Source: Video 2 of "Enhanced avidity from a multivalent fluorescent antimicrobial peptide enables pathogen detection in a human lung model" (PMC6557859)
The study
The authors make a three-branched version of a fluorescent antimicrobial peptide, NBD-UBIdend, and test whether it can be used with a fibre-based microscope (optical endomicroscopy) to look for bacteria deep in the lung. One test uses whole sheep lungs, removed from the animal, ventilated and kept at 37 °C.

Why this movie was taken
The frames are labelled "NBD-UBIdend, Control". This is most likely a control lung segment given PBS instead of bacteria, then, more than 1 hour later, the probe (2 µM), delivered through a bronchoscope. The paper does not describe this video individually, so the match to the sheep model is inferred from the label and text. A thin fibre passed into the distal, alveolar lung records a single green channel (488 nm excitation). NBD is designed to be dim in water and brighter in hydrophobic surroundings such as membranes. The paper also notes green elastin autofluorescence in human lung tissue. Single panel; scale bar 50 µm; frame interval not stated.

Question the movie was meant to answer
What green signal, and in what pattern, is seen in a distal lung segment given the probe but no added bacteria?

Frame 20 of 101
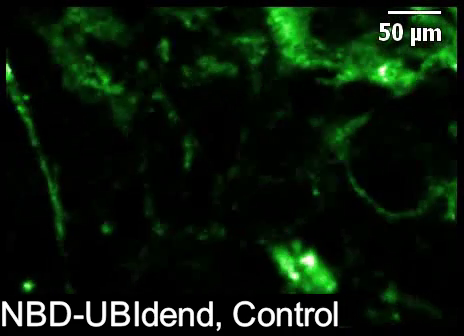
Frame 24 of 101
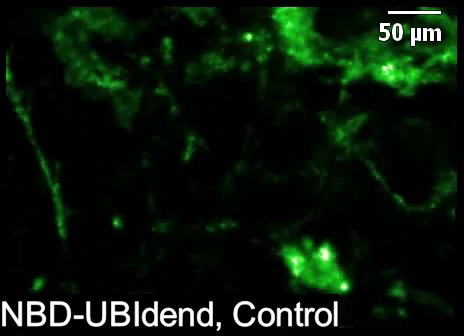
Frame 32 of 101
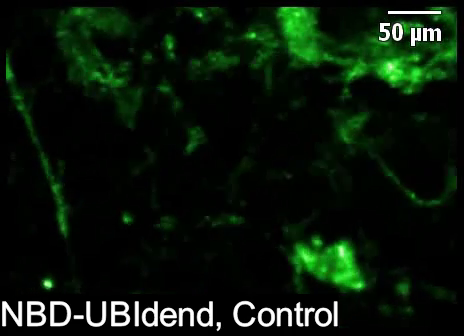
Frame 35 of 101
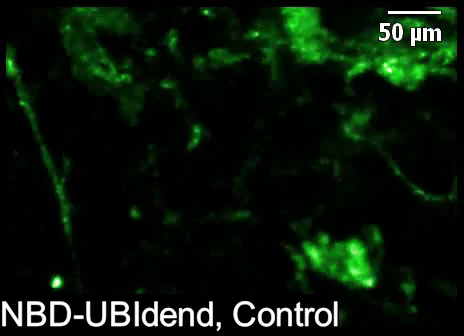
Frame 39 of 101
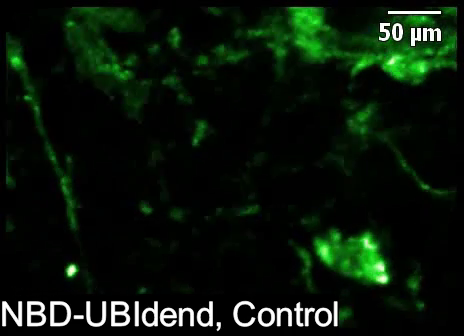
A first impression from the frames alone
Two motion classes: rounded material travels about twice as far as the linear scaffold lying between it. Seen in frames (rough contact-sheet readings against the scale bar): from about frame 20 to 101 the isolated spot and the knob on the patch travel nearly the same vector, roughly 165-175 µm, although well over 100 µm apart. The Y-shaped fragment and the long strand move only about 90-100 µm, and the thin wall next to the patch covers less than half of the knob's path after frame 39. A smooth strain field would not easily give two distant objects the same vector while structures between them move half as far. Inference: the field may superimpose two mechanically separate layers, either a septal and elastic scaffold held back by fibre contact plus a second sheet behind it, or scaffold plus loose airspace contents (cells, secretions, fluid). If the patch is airspace content, the control signal is not only elastin, which bears on what counts as background for the probe. The notes describe shear but not this grouping by shape. Septum and thick wall fit the slow group less cleanly.

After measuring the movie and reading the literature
Overlapping lung layers slide at different speeds
In one control sheep-lung movie, two bright bodies overtake slower features beside them, so the picture overlays material at more than one depth; this is most simply tissue layers sliding past the fibre tip, although loose material in the air spaces has not been ruled out.

What cannot be tested comes first. The movie has no depth series, lavage or no-probe control, so neither the depth nor the identity of the moving bodies is known. What can be tested is whether one continuous sheet of tissue explains the motion.

It does not. In both pairs examined (2 of 2), a fast body overtakes a slow feature. The bright spot passes from 33 µm on one side of the strand's line to 72 µm on the other, and the dim spot passes a faint neighbour; both are visible by eye. Of 10 named features, 5 moved 48-60 µm between frames 50 and 101 and 5 moved 95-157 µm. Grouping tracks in one time window and testing them in the next, two sheets beat one in 3 of 3 windows, by about a fifth. The modest gain means two flat sheets are still too simple.

The first reader got two things partly wrong. The bright spot does not share the knob's path (220 against 168 µm); the dim spot does (176). And shape is at most a tendency. All 5 named fast features are compact and 4 of 5 slow ones linear, but those were picked partly by shape. Over all tracks the link is not significant, though round features lean fast later on: 10 of 14 against 22 of 46 lines in frames 50-80.

The likeliest cause is layered alveolar tissue shearing as the fibre or lung moves (about 65%, inferred). Fast and slow features surge and slow together (r = 0.79), one curved wall has a slow end and a fast side, and in Video 4 two overlapped walls come apart. Against this, fast bodies do not fully stop in pauses (dim spot 1.17 against 0.29 µm per frame in frames 23-30) and the speed ratio varies from 1.2 to 3.4 for the dim spot and knob. Loose or weakly attached airspace material therefore keeps about 25%. The bodies measured are about 8-11 µm wide, a size that would suit cells but does not identify them.

The paper counts dots and does not discuss motion; its only figure of this experiment, Fig. 4, shows a single control still. The nearest paper opened, PMC7202624, already says that lung endomicroscopy reads 3D structure in 2D and that unattached macrophages can overlap the scaffold. Floating fluorescent bodies are also reported, and non-rigid alveolar motion is a known registration problem. What is left is a measured example in one control movie. A depth series and imaging before and after lavage would decide the cause.

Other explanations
(a) Tissue scaffold plus loose or weakly attached airspace contents: about 25%. For: 5 of 5 named fast features compact, 7.7-10.9 µm where measured; incomplete stopping in pauses; round tracks lean fast later. Against: shape link not significant over all tracks; shared surges; 1 slow compact body; 1 fast wall; dim spot and knob keep their offset to about 16 px at worst and 8 px end to end over 80 frames. Only the bright spot being loose is not excluded.
(b) One smooth sheet in one plane: about 3%. Against: 2 of 2 overtakings and held-out fit in 3 of 3 windows. A smooth gradient inside each layer remains likely.
(c) Tracking or encoding artefact: about 3%. Order changes are visible by eye; synthetic shear gave 0/35 mismatches.
(d) Active cell crawling: about 3%. Direction and timing are shared with tissue.
(e) Dirt fixed on the fibre face: not for these features, as all move.

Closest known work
Nearest: PMC7202624 (opened, matching passages). Lung probe confocal imaging, depth 0-50 µm, axial resolution 15 µm; says 3D structures are read in 2D and unattached macrophages could overlap the scaffold. Same overlap; differs in human lung, no probe, no motion. Left as new: only a measured overtaking in one control movie.
PMC13294411 (opened, passages): airspace filling by air, fluid or cells; cites highly fluorescent floating structures thought to be inflammatory cells. Same candidate objects; no layer tracking in the passages.
PMC12251131 (opened, passages): lung endomicroscopy motion correction, calling for non-rigid registration in the alveolar region. No two-layer description in the passages.
PMC5755507 (opened, passages): fibre confocal of human lung slices; control tissue shows strands and no punctate dots; no motion analysis in the passages.

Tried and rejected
One affine, quadratic or cubic sheet: poor in most windows. Two rigid layers: bright-dim offset changes by about 48 px. In-sample two-sheet gain (8.5 v 16.8 µm) not relied on, since it has more parameters; replaced by the held-out test. A strict shape rule: not significant over all tracks, but not excluded as a tendency. Constant parallax ratio: not found. Neighbour mismatch: too few pairs in later windows. Two searches for parallax, layers or contact deformation gave no direct match; open-access only.

